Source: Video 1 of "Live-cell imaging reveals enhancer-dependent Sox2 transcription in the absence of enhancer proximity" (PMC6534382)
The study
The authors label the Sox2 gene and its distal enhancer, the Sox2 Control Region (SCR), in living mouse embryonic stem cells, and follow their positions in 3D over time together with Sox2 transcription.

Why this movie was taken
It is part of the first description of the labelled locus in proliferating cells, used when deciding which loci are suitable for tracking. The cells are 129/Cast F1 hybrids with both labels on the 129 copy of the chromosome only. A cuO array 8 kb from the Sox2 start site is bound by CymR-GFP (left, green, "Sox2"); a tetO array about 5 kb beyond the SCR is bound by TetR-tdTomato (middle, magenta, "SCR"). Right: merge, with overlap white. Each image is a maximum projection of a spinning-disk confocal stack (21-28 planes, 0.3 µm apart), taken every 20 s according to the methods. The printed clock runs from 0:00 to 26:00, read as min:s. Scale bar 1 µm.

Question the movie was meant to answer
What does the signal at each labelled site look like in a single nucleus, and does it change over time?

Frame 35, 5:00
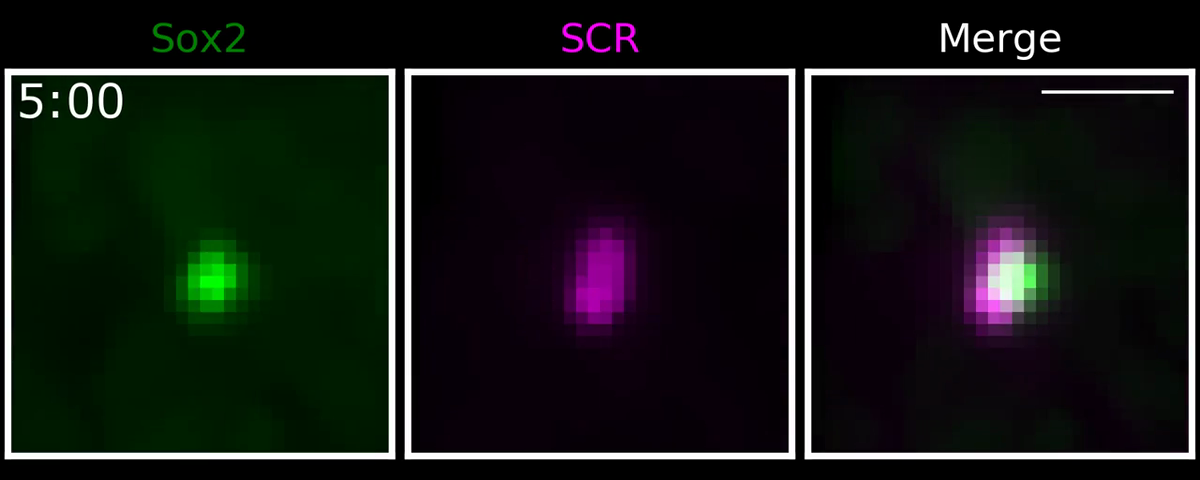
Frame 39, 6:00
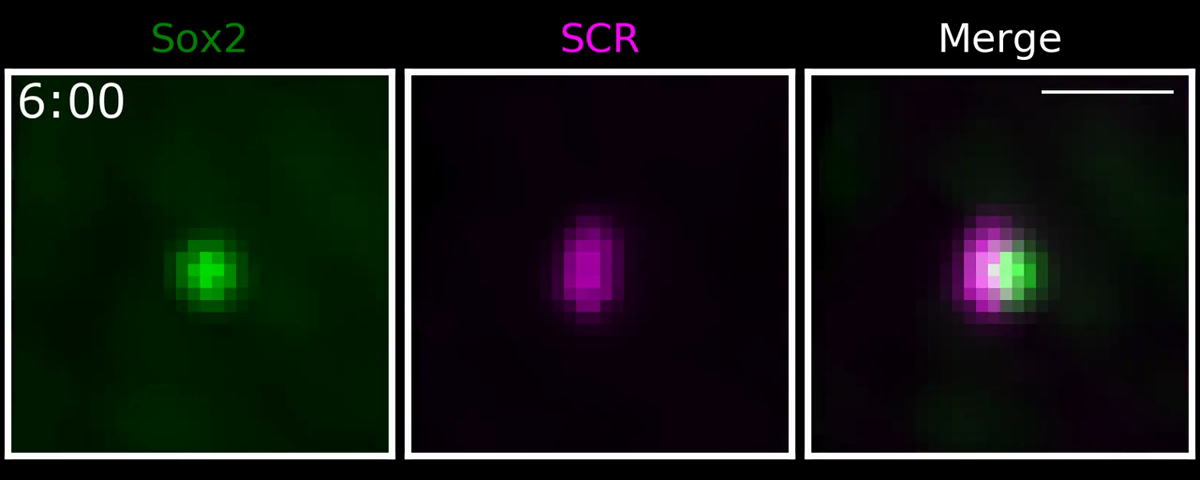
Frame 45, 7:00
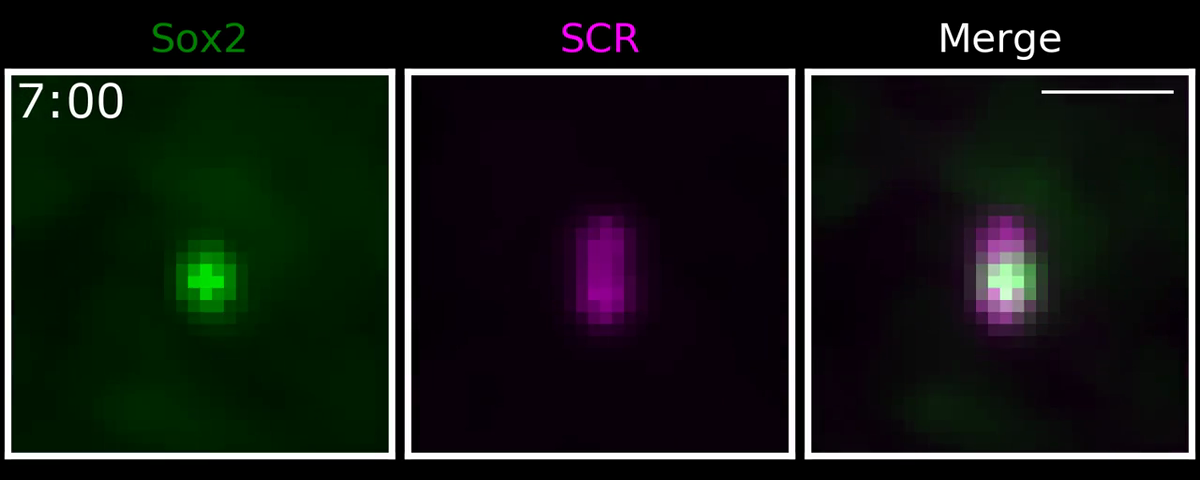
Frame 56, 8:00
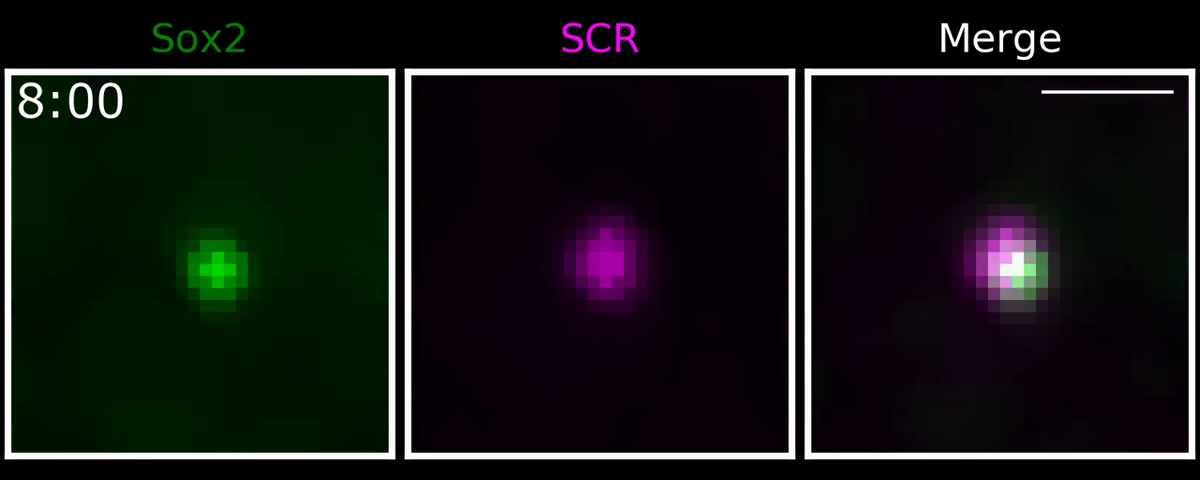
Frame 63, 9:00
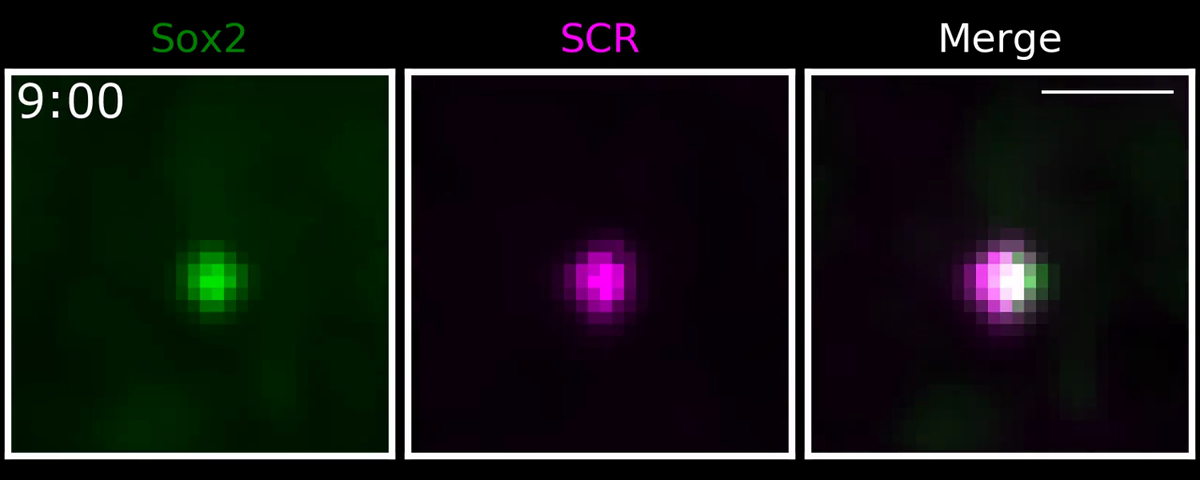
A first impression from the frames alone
SCR focus resolves briefly into two similar lobes, then rejoins. Frames: soon after 7:00 the TetR-tdTomato rod narrows at its waist into two dim lobes about 0.4–0.5 µm apart, then becomes one shorter oval by frame 54. The lobes are similar in brightness, and compact foci before and after are brighter than either. Knowledge: only one allele is tagged, so two SCR signals are most simply two sister copies held nearby by cohesin. Inference: this locus may be replicated while looking single in most images. Compact foci are already bright at 0:00 and no lasting step-up follows, so any SCR replication probably came before the movie. One tetO array with two clumps is the main rival.

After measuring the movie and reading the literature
Enhancer label stretches and briefly splits in two
In one mouse stem cell (1 of 1 shown) the label beside the Sox2 enhancer stretches repeatedly, and at one time point it opens into two clear spots about half a micrometre apart while the Sox2 label stays single; the source paper presents this movie as showing sister copies of the locus.

Four things that would settle the cause cannot be tested in these movies: cell-cycle stage, total label against a known unreplicated cell, the raw 3D stack, and the fate of the label at mitosis. What follows is therefore one nucleus, described, with an inferred cause.

The observation holds. The file shows 80 distinct images, mostly twice each, so the reported interval is four time points. In these the SCR label is an elongated body best fitted by two similar spots 343 to 481 nm apart. Only one of the four, frame 50, has a clear waist, and there two spots fit far better than a rod. The image before it, at 440 nm, is filled in the middle where two point-like spots should show a dip. The lobes may be extended bodies, or part of the signal may bridge them.

The event is not unique. The SCR label is elongated in 21 of 80 images, in several episodes. Two spots are preferred over a rod in 14 to 18 of these; the others are not. Signal is mostly redistributed, but the sum is about 6% lower when elongated, and it falls over the movie with no upward step. The Sox2 label is round in 80 of 80 images and lies between the lobes along their axis in 4 of 4, slightly to one side. Since both colours are taken plane by plane, blur of the whole locus is unlikely.

Four cells in Videos 2 and 5 show no comparable SCR elongation: 0 of 290 fits above 1.4, many of them saturated. At least the Video 2 cells were selected as single spots, so this is a weak control.

The simplest cause is two sister copies of the SCR end, parting and rejoining. A single stretched or clumped array remains possible, and the filled image and the rod-like cases count for it.

The paper already presents this. Video 1 is titled as showing sister chromatids, and its legend reports two clear spots for the SCR label, suggesting S/G2, with such cells excluded. None of the figures opened, 1, 2, 4, 5 and 6, one supplement and two response images, plots a doublet. The nearest independent result, in human cells, shows one array double and its neighbour single for a few minutes at a time, mostly in late G2.

What is left is a small remark: in this one cell the Sox2 end never visibly splits. Tighter pairing, incomplete replication, separation in depth and chance are all open.

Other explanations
(1) One tetO array stretched or clumped, about 16%. For: only 1 image has a waist, signal bridges the lobes in frame 48, 3-7 of 21 elongated images do not favour two spots, and no step in sum is seen. Against: frame 50 rejects a rod strongly, and rod fits need lengths of 0.64-0.92 µm in frames 45-52, long for one 224-repeat array (inference). (2) Motion during the stack, focus or projection, about 3%. For: some late elongated images are dim and also broader across, so focus may contribute there. Against: colours are interleaved plane by plane in a 1.6 s stack and Sox2 is round in 80 of 80; motion of the SCR end alone is not excluded. (3) Display, denoising or compression, about 1%: repeats inflate the frame count but do not make the shape. For the single Sox2 spot: sisters held within 200 nm, separation along z, or Sox2 not yet replicated; not separable here.

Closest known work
PMC6534382 (source, opened in passages): same movie, observation and reading. PMC6504890 (Eykelenboom 2019, opened in passages): nearest independent paper. Same: with two arrays 250 kb apart, one colour is double while the other is single, for a few minutes, then single again; about 20% of time points up to 2 h before nuclear envelope breakdown, mainly late G2. Differs: human HT-1080, gene-poor locus, cell cycle known. PMC10425840 (Batty 2023, opened in passages): states that sister loci transiently split in interphase, citing others, and that cohesin loop extrusion resolves sisters in G2. PMC5987726 (Stanyte 2018): tried, not in the open collection, not read. Left as new: only that in this one mouse locus the split is at the SCR end and never seen at the Sox2 end over 26 min.

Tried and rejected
The first Sox2 fit locked onto the printed clock in some images and gave false elongations near 4; redone near the centre. A step in SCR sum marking replication: not seen, only decline. Counting arrays by intensity: not possible from an 8-bit maximum projection after bleach correction, denoising and despeckling. A claim that Sox2 copies stay within 150 nm was loosened to under 200 nm, because simulated 150 nm doublets can look as round as the roundness limit seen. A claim that all four images show two discrete spots was dropped.

